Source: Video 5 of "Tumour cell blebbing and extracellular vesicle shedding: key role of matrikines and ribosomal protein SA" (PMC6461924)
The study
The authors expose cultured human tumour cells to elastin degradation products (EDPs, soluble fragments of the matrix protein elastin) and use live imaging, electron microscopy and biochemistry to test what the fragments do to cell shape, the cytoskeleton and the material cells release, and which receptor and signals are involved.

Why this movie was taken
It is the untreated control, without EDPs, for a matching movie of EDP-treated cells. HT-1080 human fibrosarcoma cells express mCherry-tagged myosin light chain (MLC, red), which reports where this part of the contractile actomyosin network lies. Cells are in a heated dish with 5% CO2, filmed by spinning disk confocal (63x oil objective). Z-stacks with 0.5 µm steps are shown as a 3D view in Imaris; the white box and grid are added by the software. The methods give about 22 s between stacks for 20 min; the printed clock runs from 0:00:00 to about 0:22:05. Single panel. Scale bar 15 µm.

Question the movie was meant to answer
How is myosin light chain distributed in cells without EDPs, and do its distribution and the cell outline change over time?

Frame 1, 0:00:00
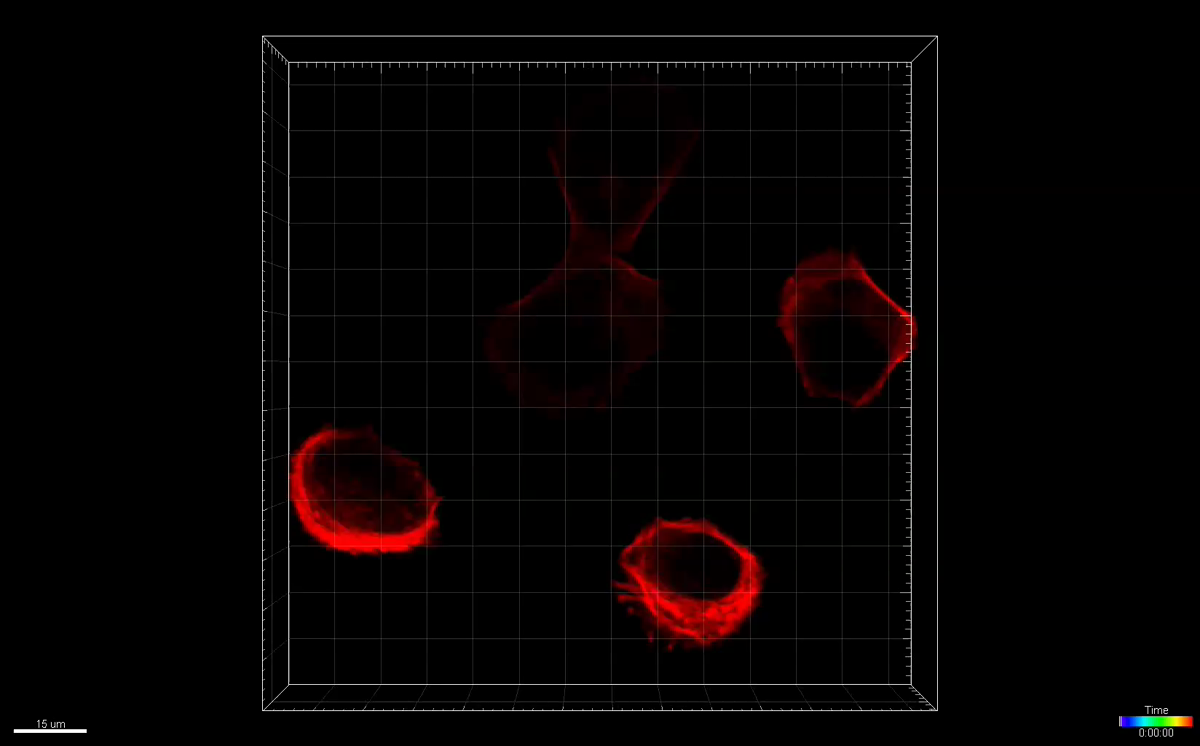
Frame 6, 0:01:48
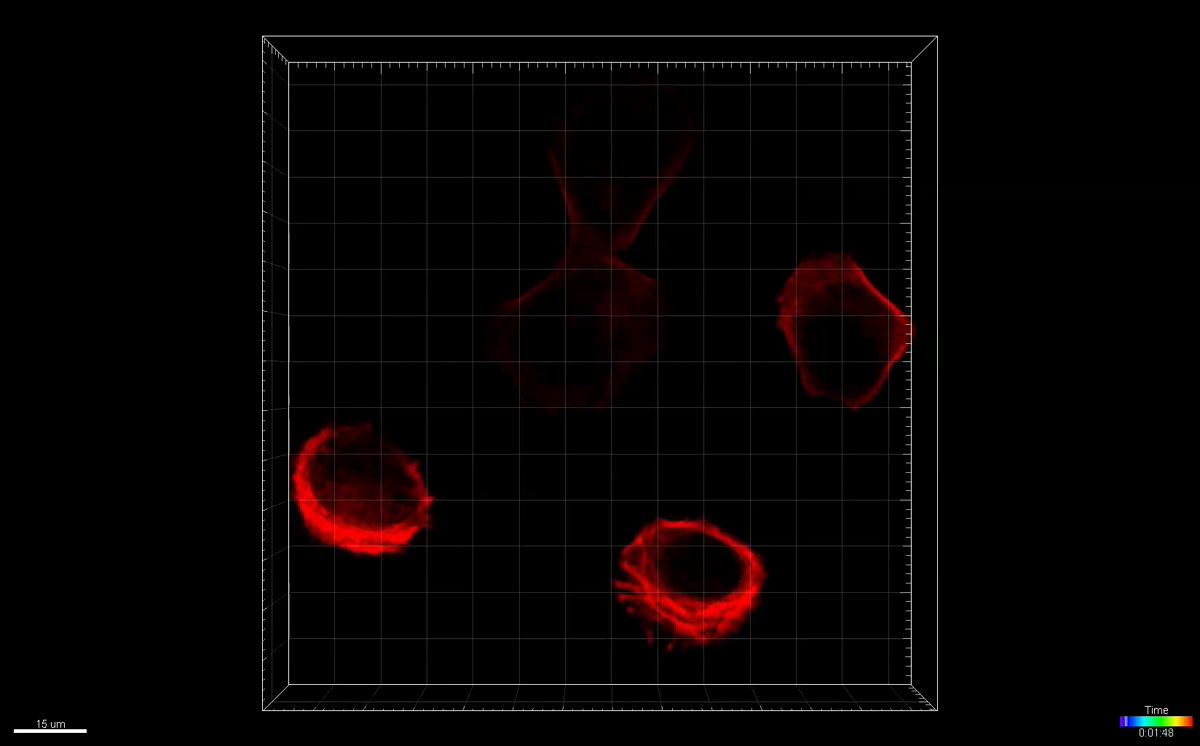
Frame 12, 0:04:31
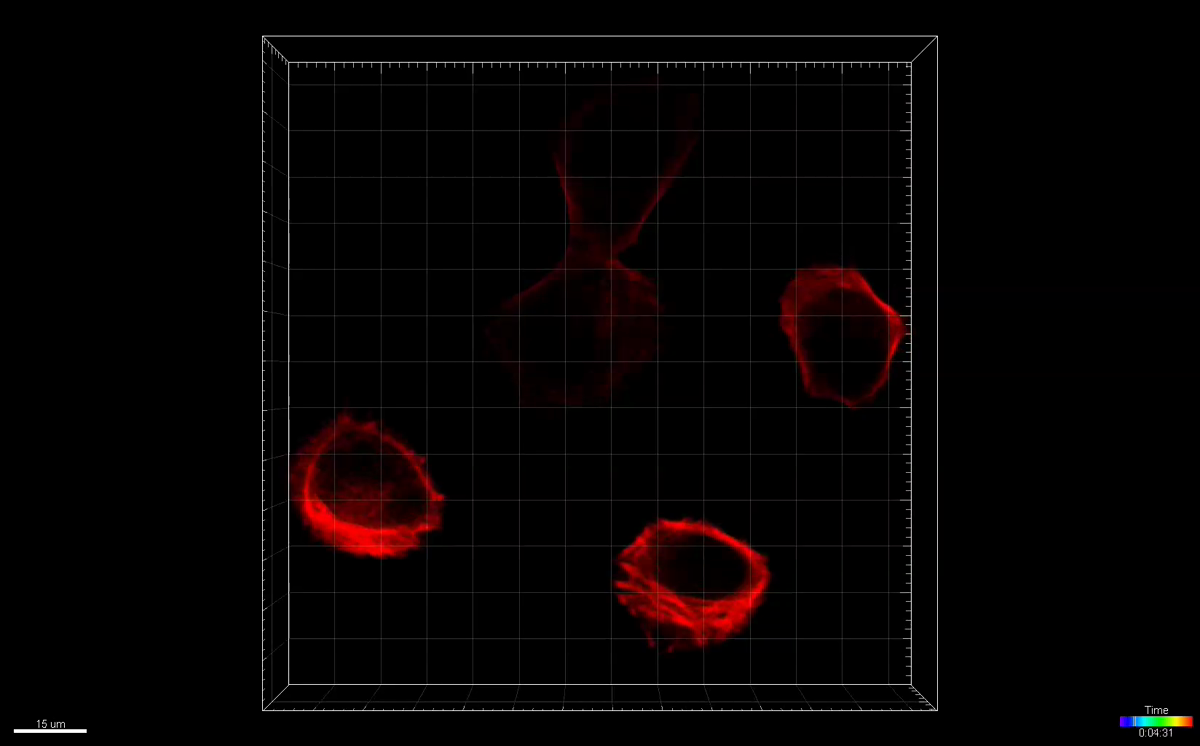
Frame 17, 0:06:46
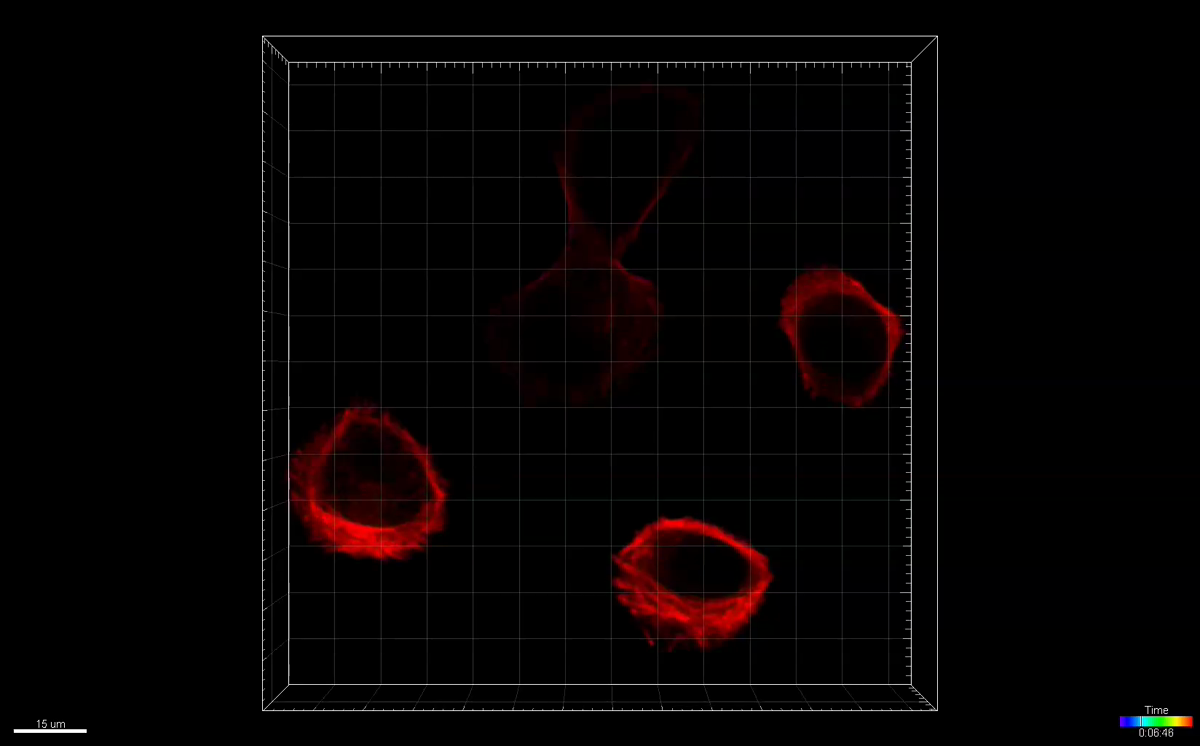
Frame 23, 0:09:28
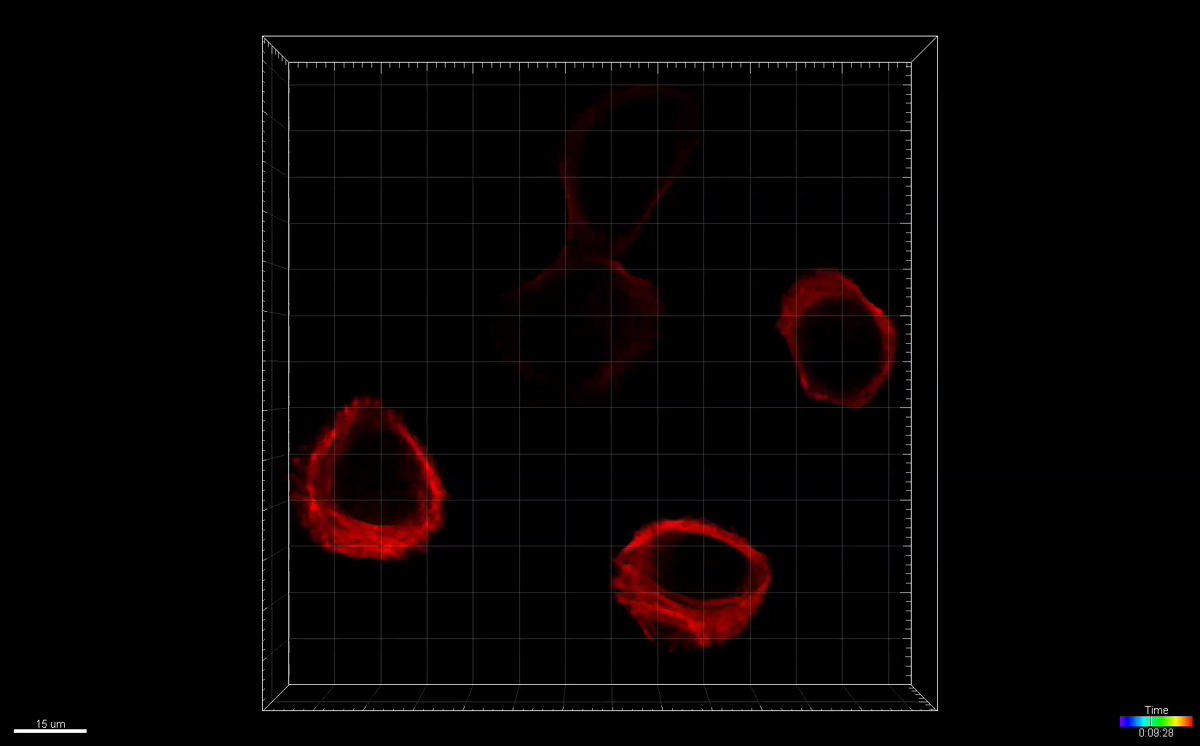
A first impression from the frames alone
MLC maximum moves to the opposite flank without the cell moving. Seen: the spiked flank starts as the brightest part and falls to about half or less. The opposite arc gains nearly 30% by about frame 17, then holds and is the strongest part at the end. The outline shifts only 1 to 2 µm. Known: rear-enriched myosin II can mark front-rear polarity, and local loss of myosin can come before protrusion. Inference: this may be a spontaneous polarity reversal before any movement, or bundles may simply disassemble faster on one side. The arc's absolute gain argues against bleaching as the whole cause. Biologically, an untreated cell could repolarise its contractile system while its shape looks static, so outline alone would be a poor baseline.

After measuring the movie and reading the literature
Untreated cell loses myosin mainly from one flank
In 22 minutes one of four untreated tumour cells lost about half the displayed myosin signal from its thick, bundle-filled flank while the opposite rim held or gained signal, so the brightest spot changed sides, but the summed signal became roughly even around the cell and did not clearly reverse.

Two tests that the claim needs could not be run: summing the raw stacks through full height, and following the cell after the film ends. Everything here is displayed brightness, from one cell of four.

A cell's contractile network is often read as a compass, with myosin II gathering where the cell will pull in. The first reader saw the myosin maximum change sides in a still cell and suggested a hidden reversal of polarity. The change of brightest side is real in the picture; the reversal is not supported.

At first the lower flank holds thick, separate stripes with spiked ends; by the end it is a smooth, dim sheet facing a thin bright arc. The lower flank falls to 0.47 of its start. The arc reaches 1.27 by frame 17 and ends at 1.08. Across the starting axis, the peak ratio goes from 1.45 to 0.46, a clear reversal in one of three measurable cells. Summed signal only evens out, from 2.34 to 1.00, and the myosin centre ends 0.48 um off centre, down from 1.75. Depending on centre and cap, the final upper-to-lower ratio is 0.61 to 1.21.

Results against a stronger story: the left and right cells also even out, 7.84 to 1.26 and 3.09 to 1.44. The early balance of loss and gain fails under display caps, and the arc's net end gain is 0.93 to 1.18. The outline is not quite static: area grows 12%, mostly by a 1.5-2.6 um advance at the right and upper right. One bin breaks the order of loss.

Lower-flank loss survives all 20 settings, as does the arc's early gain. Uniform bleaching fails, because the right cell keeps 94%. Edge limits within 3 pixels argue against large drift, but local height change stays open, at about 25%.

In the only other MLC movie, with EDPs, one of two cells switches sides while its outline changes, so side changes are not special to this cell.

The paper says only that control networks were 'properly organised', and Fig. 3d shows one still. Contractile-ring remodelling before polarity is described for RhoA in spreading cells, and myosin gathering before retraction in Dictyostelium. Tagged MLC alone can round fibroblasts.

The best reading, inferred, is one-sided bundle loss, about 60%. What remains is modest: one cell shows that a control snapshot can understate how much its myosin pattern changes in 20 minutes.

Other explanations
1. Front-rear reversal before movement, about 8%. Needs later filming, which does not exist. For: the peak switches (1.45 -> 0.46); the right/upper-right edge advances. Against: summed signal is about even (1.00; offset 0.48 um); the arc does not retract; the net 1.0 um movement is rightward, across the lower-to-upper axis.
2. Height, focus or z-clipping change, about 25%. Needs raw stacks. For: rendered projection; the striped cell's fibres and the left cell's central haze both fade; all three measurable cells become more even; a rim turning upright brightens. Against: edge limits within 3 px, right neighbour keeps 94% of its total, the striped flanks move in opposite directions.
3. Bleaching plus display saturation, about 7% as main cause. For: the total falls 38%, early pixels clip, and the net end gain of the arc vanishes in some settings. Against: right neighbour at 94%; early arc gain survives every cap; clipping hides loss and does not create it.
4. Slow rotating myosin zone: offset angle 270 -> 185 -> 71 deg. One partial sweep with falling signal cannot be told from sequential loss.

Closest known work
Nearest: PMC8044225 (opened, passages). In spreading Caco2 cells a transient cortical active-RhoA ring is remodelled before actomyosin reorganises and front-rear polarity follows. Same: a contractile ring in single spread cells is remodelled. Differs: RhoA reporter, epithelial cells, seeding-driven spreading. Left as new: only a single untreated HT-1080 cell whose MLC peak changes sides with little outline change.
PMC5863766 (opened): in Dictyostelium, myosin II gathers at the future rear 2-4 s before retraction from repellent, about 2-fold. Differs: cue-driven, seconds, followed by retraction, absent here.
PMC10550287 (opened): MRLC-GFP makes many wild-type fibroblasts smaller and round with peripheral actin; with Rho activator 24% show the full peripheral band. A caution that this control's round ring shape may come from the tag; no asymmetric loss in the passages read.
Abstract only: PMC8595366 (rear myosin II limits reversal in HL60-like cells), PMC4714978 (arcs fuse into ventral stress fibres), PMC3396643 (myosin II in contractile assembly).

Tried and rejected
An early-phase 'transfer' balance was dropped: it fails under display caps. An exact end ratio of 0.98 was dropped for a range, 0.61-1.21. Per-frame masks jumped for the left cell (10,595-17,066 px) and were replaced by fixed union masks. Top-cell edge radii were too noisy (up to 12 um jumps), and the cell was left out of a check. Phase-correlation drift mixes shape change with motion, so edge limits were used; these do not test local height. Video 6 is tilted, so its pixel offsets were not converted to um. Spearman values are descriptive; no p-value is claimed.

